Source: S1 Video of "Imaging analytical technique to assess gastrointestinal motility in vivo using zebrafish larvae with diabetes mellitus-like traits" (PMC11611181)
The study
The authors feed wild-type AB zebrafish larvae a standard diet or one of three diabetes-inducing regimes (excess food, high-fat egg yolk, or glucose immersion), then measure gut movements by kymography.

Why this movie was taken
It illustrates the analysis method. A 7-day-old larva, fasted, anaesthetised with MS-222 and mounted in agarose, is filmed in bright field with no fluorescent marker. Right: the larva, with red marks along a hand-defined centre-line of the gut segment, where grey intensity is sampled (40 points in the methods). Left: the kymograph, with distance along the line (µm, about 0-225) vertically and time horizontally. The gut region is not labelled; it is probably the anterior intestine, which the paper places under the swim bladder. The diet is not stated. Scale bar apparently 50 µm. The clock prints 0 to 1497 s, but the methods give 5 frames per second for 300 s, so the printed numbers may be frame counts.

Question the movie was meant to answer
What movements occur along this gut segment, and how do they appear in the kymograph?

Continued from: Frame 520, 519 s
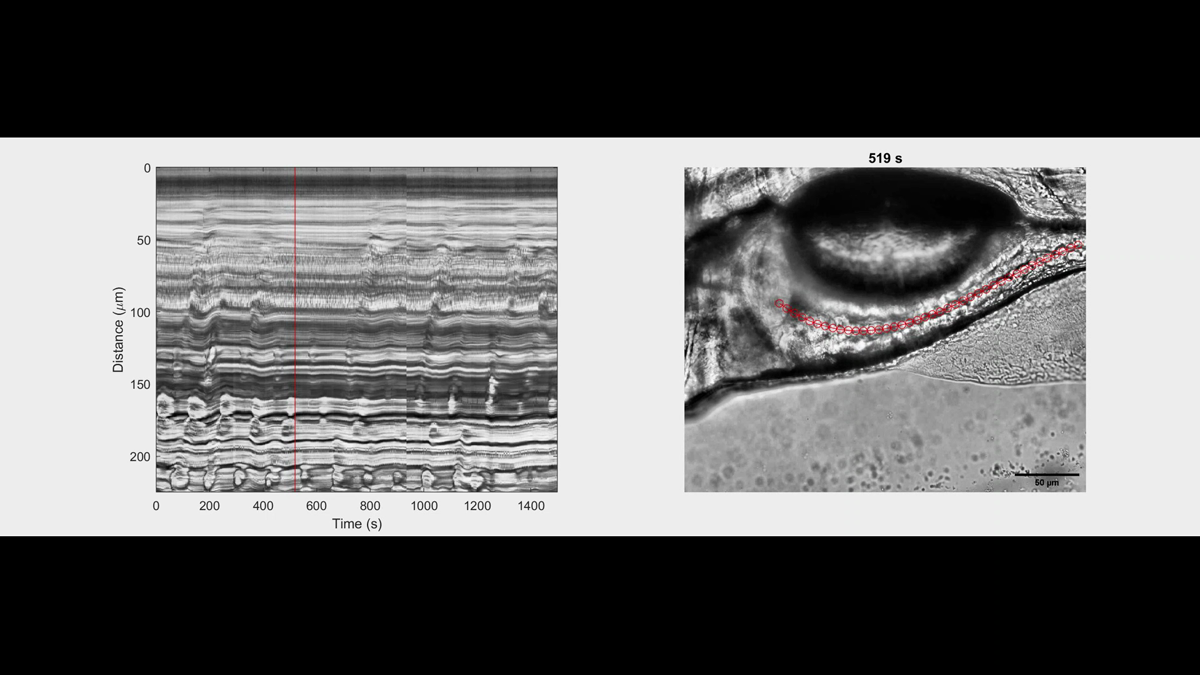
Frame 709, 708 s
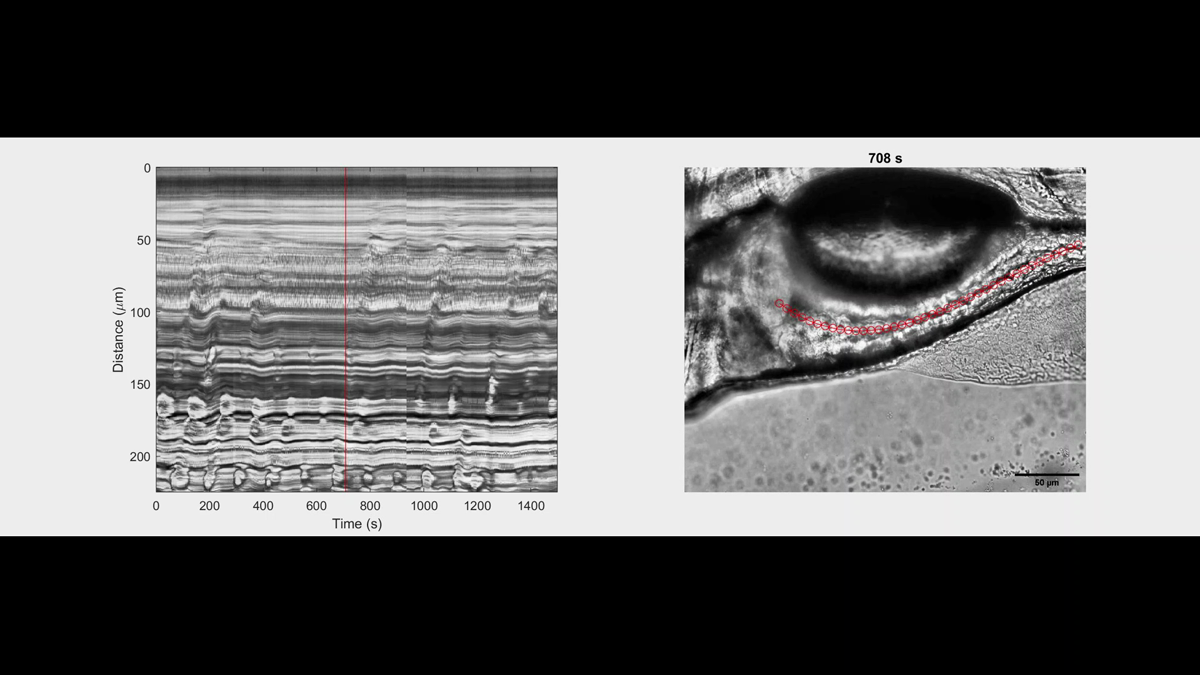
The gut keeps starting contractions at its tailward end, but they fade before the headward half. The fifth passes 135 µm at about clock 576 and then disappears. The sixth begins beyond 210 µm at about 540, passes 178 µm near 606 and 162 µm near 612, and is narrowing the wall at 140-148 µm as the cursor arrives. A seventh starts beyond 200 µm near 655-660 with a strong pinch there. In the kymograph these are the openings beyond 200 µm near 540-570 and 655-705, and only slight thickenings of the bands at 160-175 µm near 490-520 and 610-640.

The middle of the segment near 135 µm has now narrowed at intervals of about 130 units, somewhat longer than the 117 or so at the tailward end, and the delay between the two stretches has grown since the start. A slower headward stretch following a faster tailward one would do this, as would slowing conduction.

Nothing narrows between about 50 and 110 µm for roughly 270 units after the third wave leaves. That quiet follows two contractions that stopped partway, so it does not show that pacing ceased.

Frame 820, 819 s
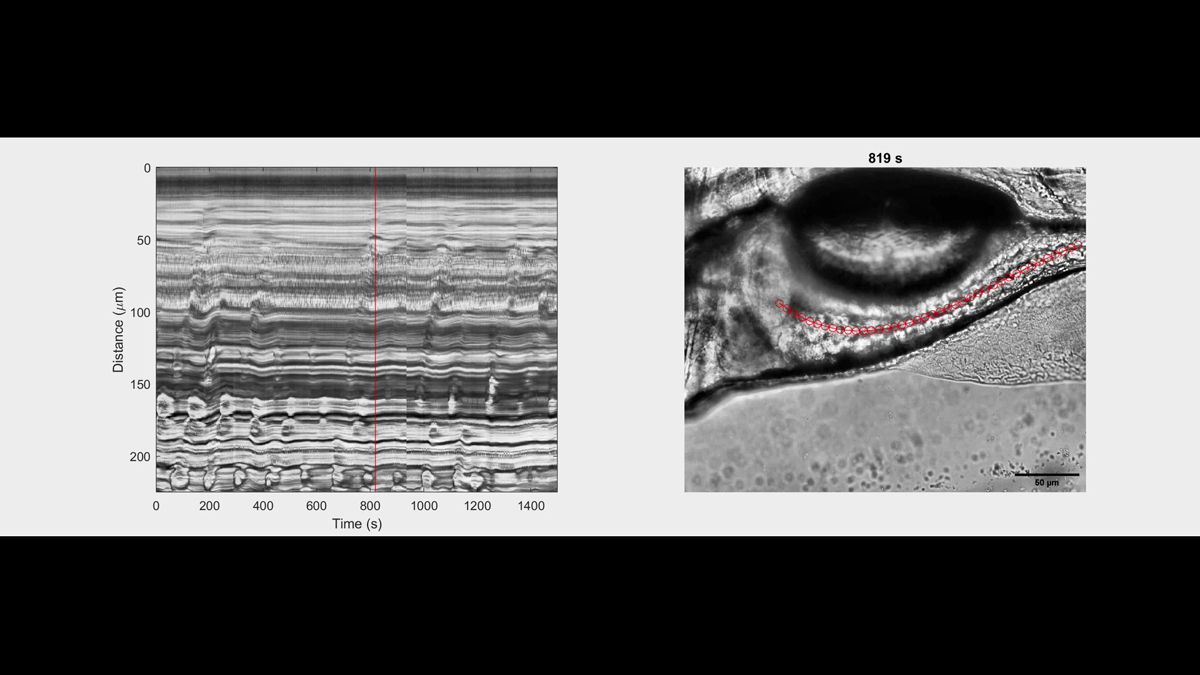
The gut sends a contraction through the whole headward half for the first time in several cycles. The sixth wave passes 135-140 µm at about clock 714, 110 µm at 732, 95 µm at 756, 80 µm at 774, 64 µm at 798 and about 48 µm at 816. The kymograph deflections at 95-100, 80-90 and then 50-60 µm are one slanted track, which a fold merely slipping through focus would not produce. The speed is near 0.9 µm per unit, or about 4.5 µm/s if the clock counts frames. In the larva, the changing texture of the folds beneath the front of the swim bladder is this wave arriving.

Behind it the seventh contraction narrows the wall at 165-185 µm near 740, which gives the small disturbance near 180 µm. The tailward end takes its next turn near 770-790, with a small opening beyond 200 µm in the kymograph, so its beat does not pause.

Headward waves in this part of the gut may mix food in a fish that lacks a stomach (PMC7859111); with an empty gut there is no visible load to move.

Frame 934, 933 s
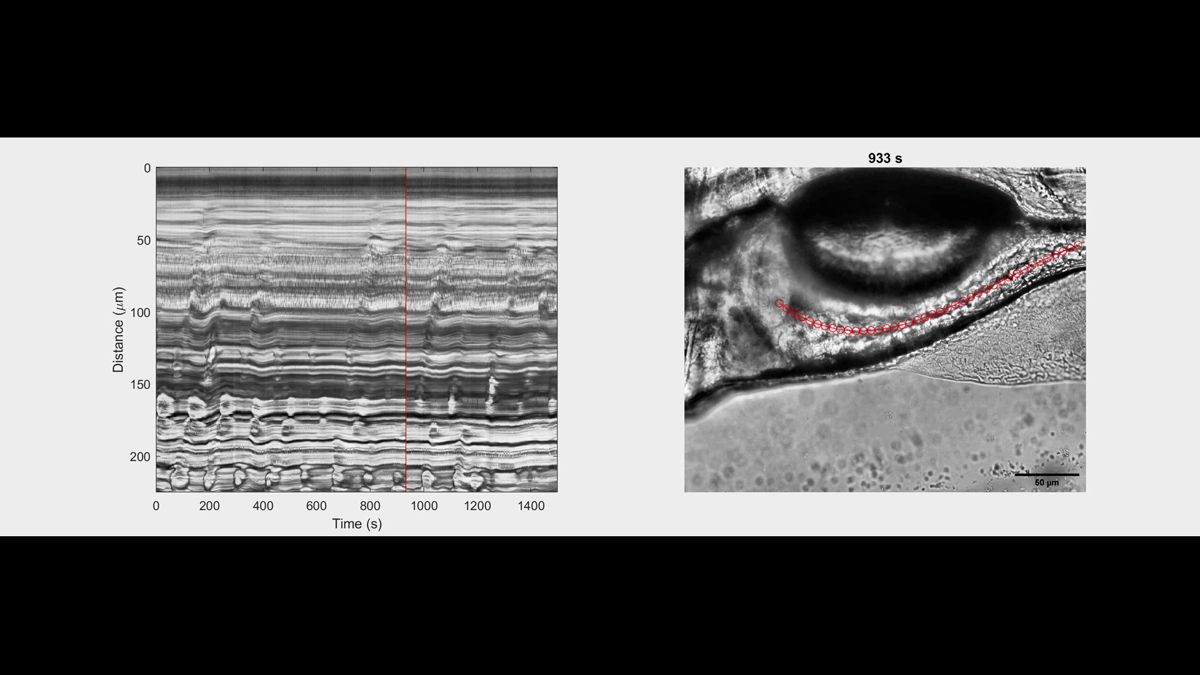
The gut finishes one full contraction and follows it with a weak one before a short lull. The sixth wave ends near 40 µm at about clock 822, and the tissue near 45-60 µm relaxes over the next 40-50 units. The seventh passes 138 µm at about 855, 102 µm at 888, 90 µm at 903 and 72 µm at 918, but with less than half the narrowing of the wave before it. It is hard to see in the kymograph because the folds barely cross the sampled line.

The tailward end narrows again near 880-885, with a small opening beyond 200 µm in the kymograph, on time at about 115 units after the last. The gut is therefore still paced, and weak shortening rather than a missed beat explains how quiet the bands look. By clock 927-933 the wall changes little anywhere.

Fine striping near 60-95 µm persists through the lull, but it lacks the regular rhythm of the tissue near the heart, so its source stays open.

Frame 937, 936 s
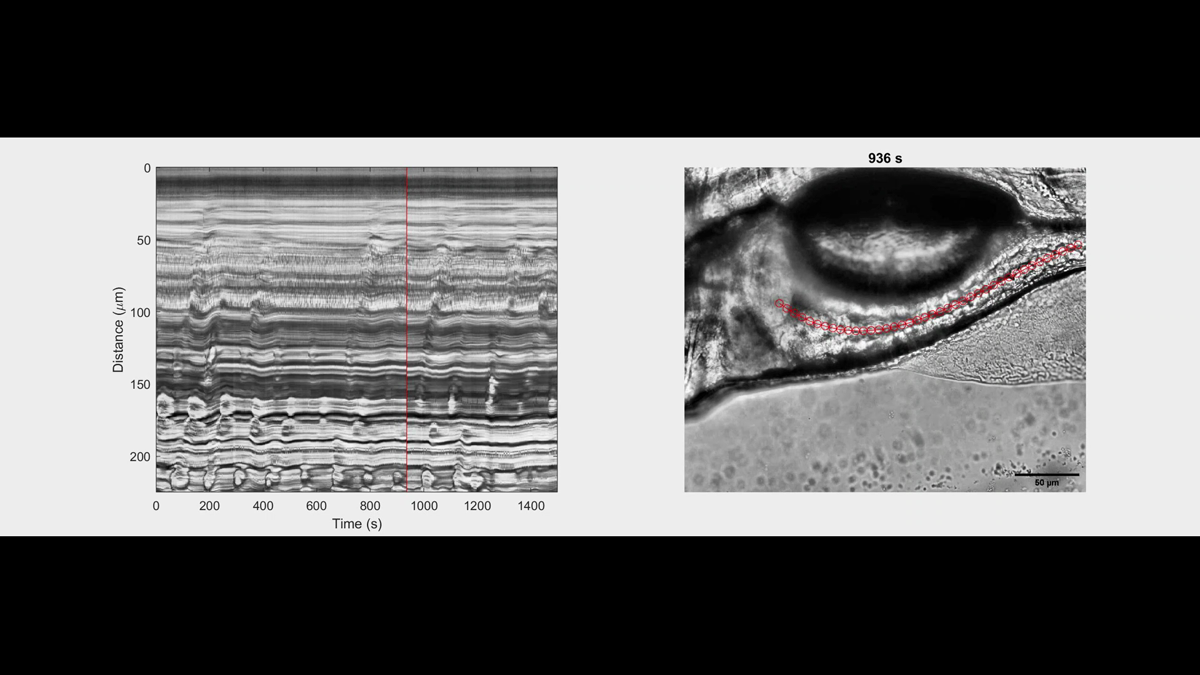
The gut itself stays still over these three clock units, between one weak contraction that has just faded headward and the next. If the clock counts frames, the interval is about 0.6 s, roughly a fortieth of the slow cycle, so stillness here cannot tell resting muscle from muscle between contractions.

The whole scene, including the body outline, swim bladder and debris outside the larva, jumps tailward by about 1.2 µm between these frames. That is movement of the specimen or image, not of the gut wall, and it makes the sharp break across the kymograph. The sampled line now lies on slightly different tissue, so a site such as 160-175 µm may look different afterwards without any change in its muscle.

Ahead of the gut, the dark wedge and neighbouring tissue also change shading. From other work, larval hearts usually beat two to three times per second, somewhat slower under anaesthetic, so about one beat could fit in this interval and tug on that tissue, but two frames cannot show a beat.

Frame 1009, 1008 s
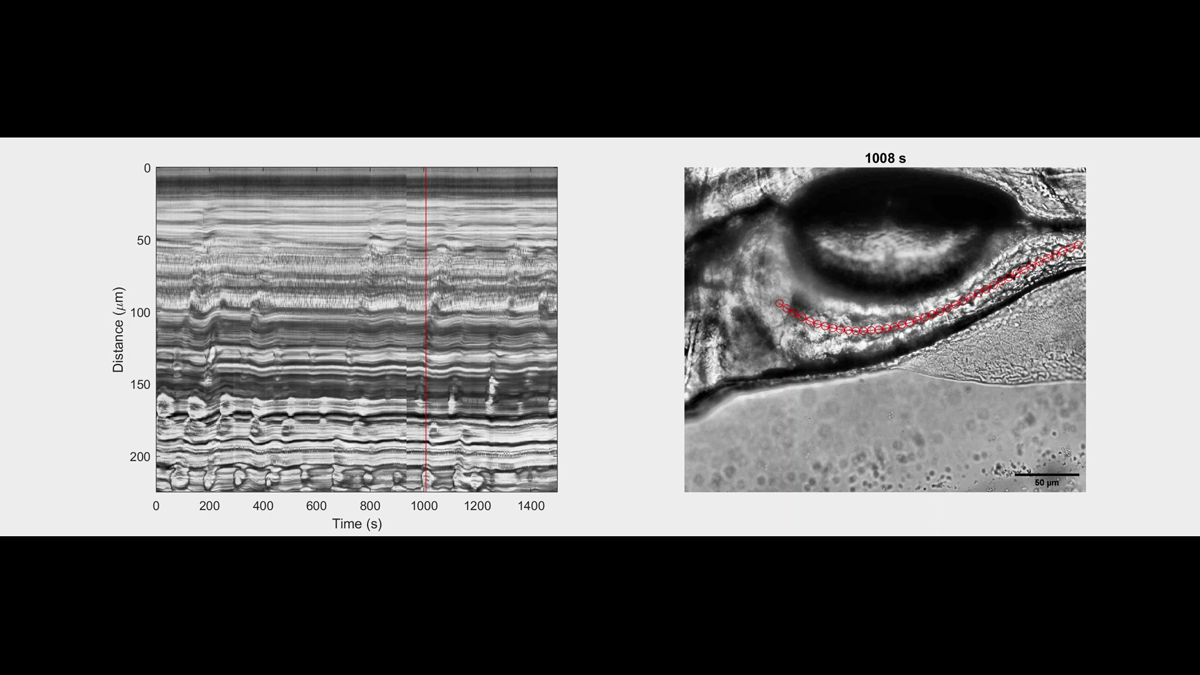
The gut leaves its lull with a new contraction running headward. The walls narrow near 155 µm at about clock 972, near 140 µm at 990 and near 118 µm at 1005, and the moving zone of wall motion can be followed along the tube in the larva. The brief bright kymograph event near 150-165 µm at roughly 975-1000 is this contraction crossing the sampled line. The line has rested on slightly different tissue since the whole image jumped, so the event looks unlike the earlier bulges at this site.

The tailward end narrows beyond 220 µm at about 996, and the kymograph bands beyond 200 µm part as the cursor reaches them. That start comes about 115 units after the last, or 23 s if the clock counts frames, so the tailward beat continues.

The two events fall almost together, but they belong to different waves: the one farther headward set off at least one cycle earlier. The delay between the tailward end and the middle is now longer than at the start, and the wall between them moves too little to link each pair with confidence.

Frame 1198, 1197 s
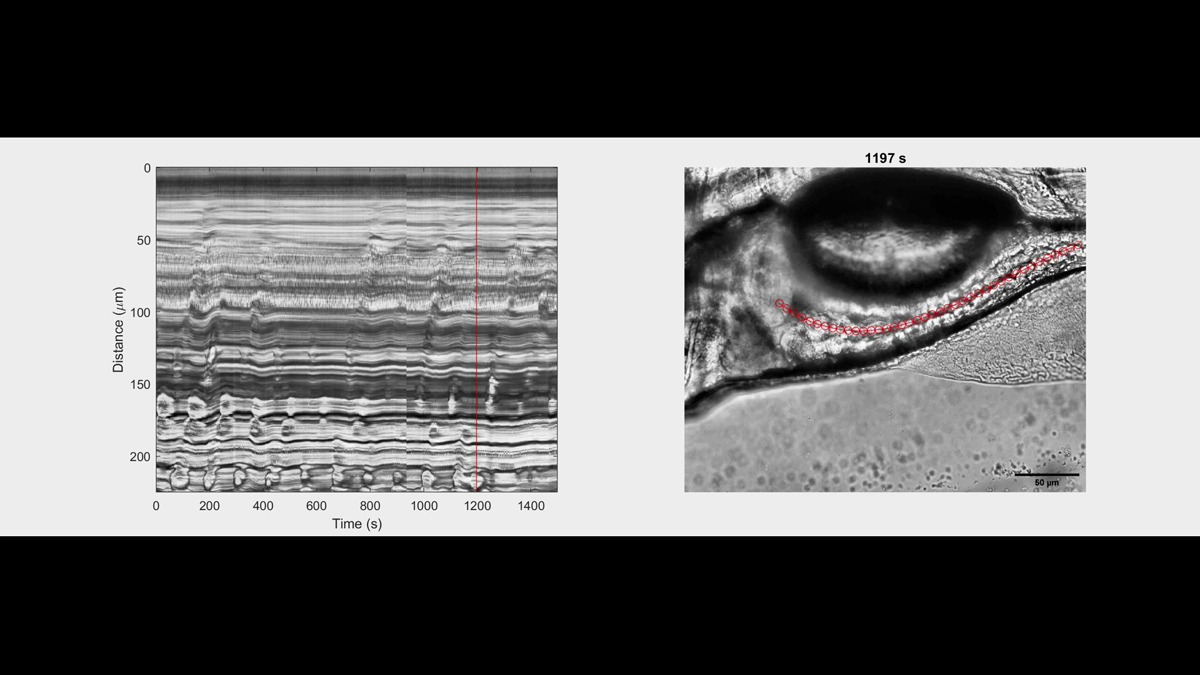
The gut completes one strong headward wave and a weaker one behind it. The first passes 102 µm at about clock 1026, 80 µm at 1050, 64 µm at 1074 and 52 µm at 1080. The folds near 85 µm close from about 13 to 8 µm near 1065, and the ring of narrowing is visible below the swim bladder. The kymograph shows an unbroken slant from about 105 to 50 µm. As this ring passes, the folds tailward of about 100 µm slide 1-3 µm tailward and recover by about 1130, as with earlier strong waves.

The next wave passes 155-165 µm at about 1092, 138 µm at 1116, 118 µm at 1140 and 95 µm at 1164, then fades near 84 µm by 1188. Both rounds run headward; the bright event at 155-170 µm near 1100 is the second of them.

The tailward end starts another contraction beyond 220 µm at about 1110, which passes 195 µm at 1128 and 182 µm near 1150. Unusually, it opens a second time near 1180, and this may be an extra local contraction or luminal contents rearranging.

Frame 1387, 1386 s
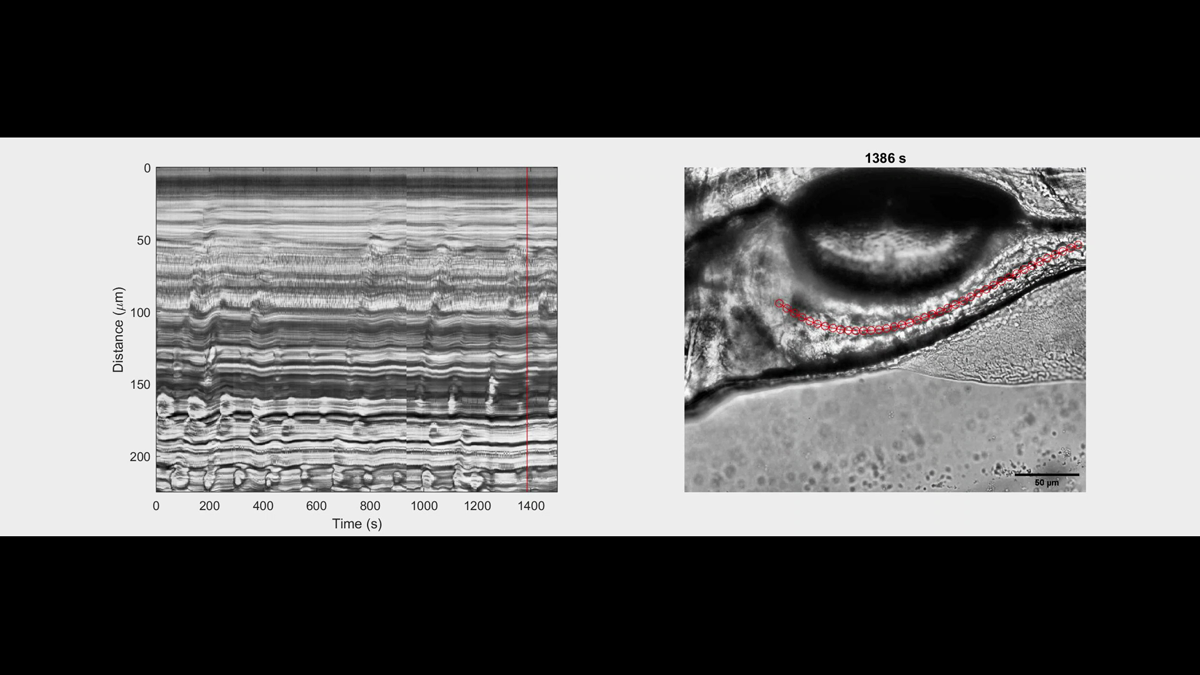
The gut carries one contraction from its middle to its headward end and begins the next. The wave passes 160 µm at about clock 1235, 148 µm at 1242, 135 µm at 1248, 118 µm at 1272, 102 µm at 1290, 88 µm at 1314, 72 µm at 1338 and 56 µm at 1350. In the kymograph the bright event at 145-170 µm and the later deflections at 85-100 and 50-55 µm are parts of this single track. The narrowing is small at 100-120 µm, so the bands there look almost level although the wave does cross them. Its speed is about 0.8 µm per unit, near 4 µm/s if the clock counts frames.

A following wave narrows the wall weakly near 165 µm at about 1356 and more clearly near 148 µm at 1374 and 135 µm at 1380. The middle of the segment thus keeps its interval of about 130 units.

The site beyond 200 µm no longer shows its earlier bulges. Weaker shortening there, or folds lying differently under the sampled line, could explain that, so its beat cannot be followed here.

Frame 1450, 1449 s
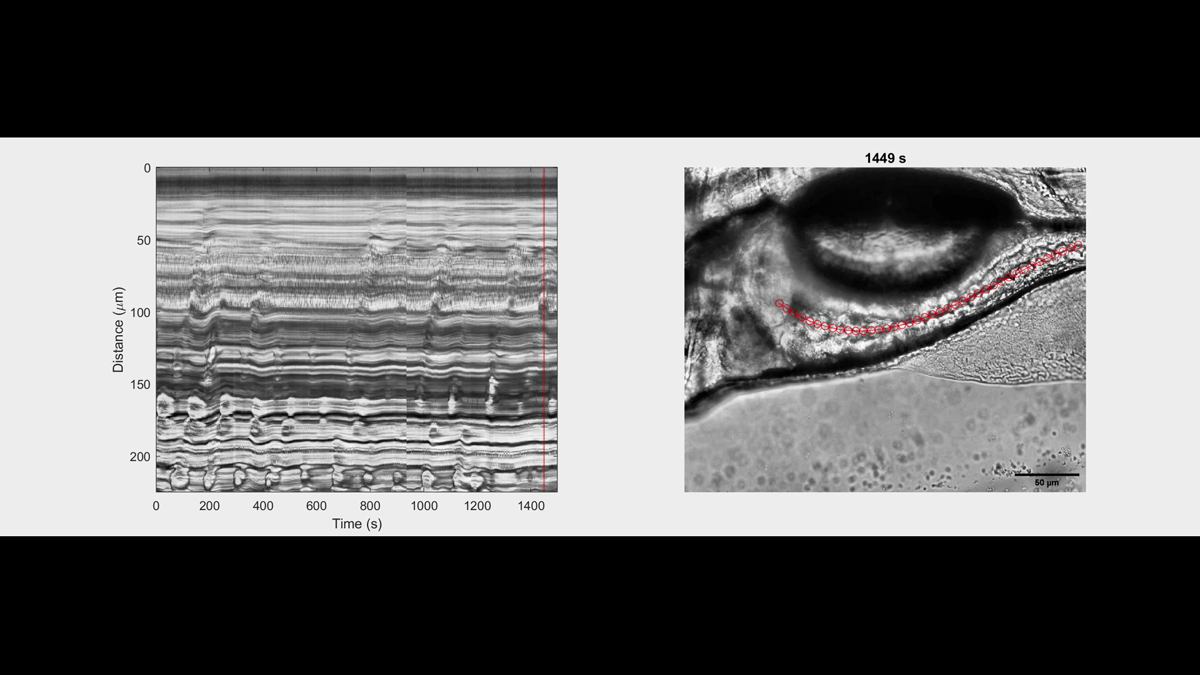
The gut brings its latest contraction into the headward half, where it pinches the wall strongly again. Having crossed the middle near clock 1380, the narrowing passes 102 µm at about 1428 and 95 µm at 1434, and is approaching 80 µm as the cursor arrives. The kymograph bands at 85-100 µm deflect at roughly 1430-1460 as this ring crosses them. The bands at 105-130 µm move little beforehand, so this wave is fainter between the middle and the headward half than the one before it.

The headward stretch narrowed last near 1310, about 125 units ago (25 s if the clock counts frames), which is the same pace as the middle of the segment. The timing and order fit one headward wave better than a contraction triggered separately here, since the middle narrowed about 50 units earlier, the usual delay between these stretches.

The tailward end shows no clear opening before this wave. Headward muscle can therefore contract fully when the tailward signal has become too weak to see.

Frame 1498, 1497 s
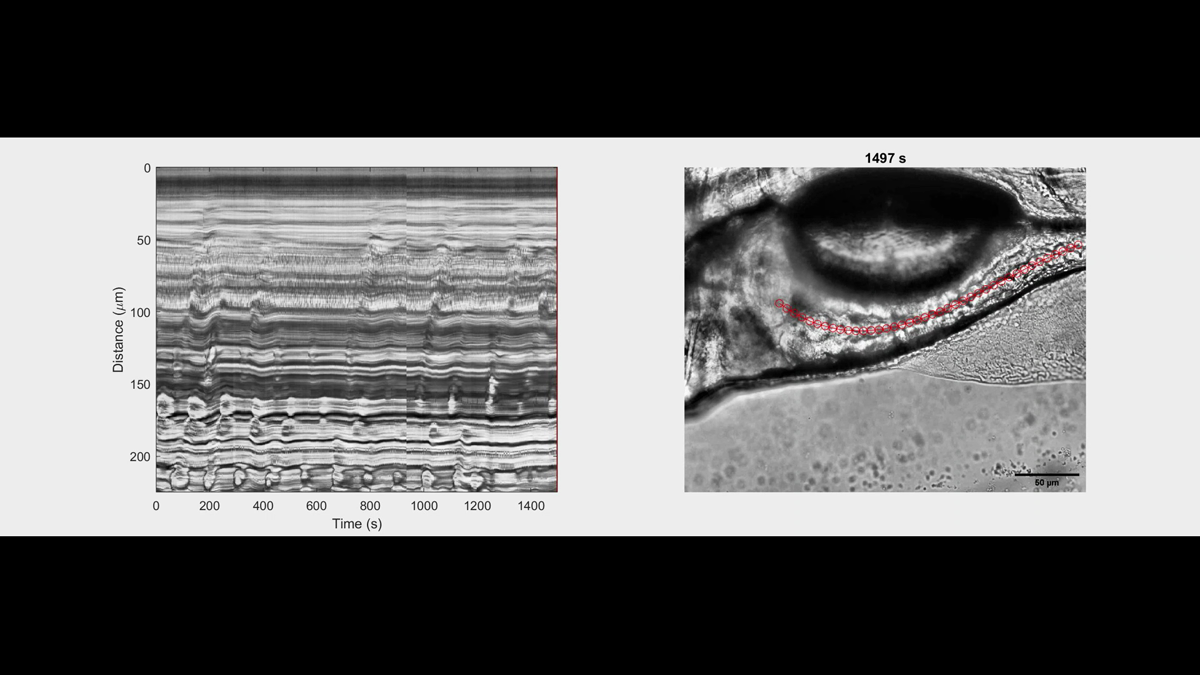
The gut ends the recording with one contraction fading headward and another entering the middle. The ring passes 80 µm at about clock 1452 and 72 µm at 1458, with folds near 85 µm drawn to about 8 µm apart from 13, then weakens near 64 µm by 1470. The small bright kymograph event near 160-170 µm at about 1465-1495 is the next wave narrowing the wall there, about 110 units after the last weak one at this site. The headward event comes first only because it belongs to the earlier wave.

Over the whole recording, the segment carries repeated headward waves of shallow narrowing, starting about every 117 units at the tailward end while that end can be followed, and passing the middle about every 131 units (23 and 26 s if the clock counts frames). They travel at about 0.7-0.95 µm per unit (3.5-5 µm/s) and several stop before the headward end. The strongest are accompanied by a tailward slide of the wall. Paced circular muscle with variable recruitment probably explains this, but neither pacemaker, nerve activity nor muscle force is visible.

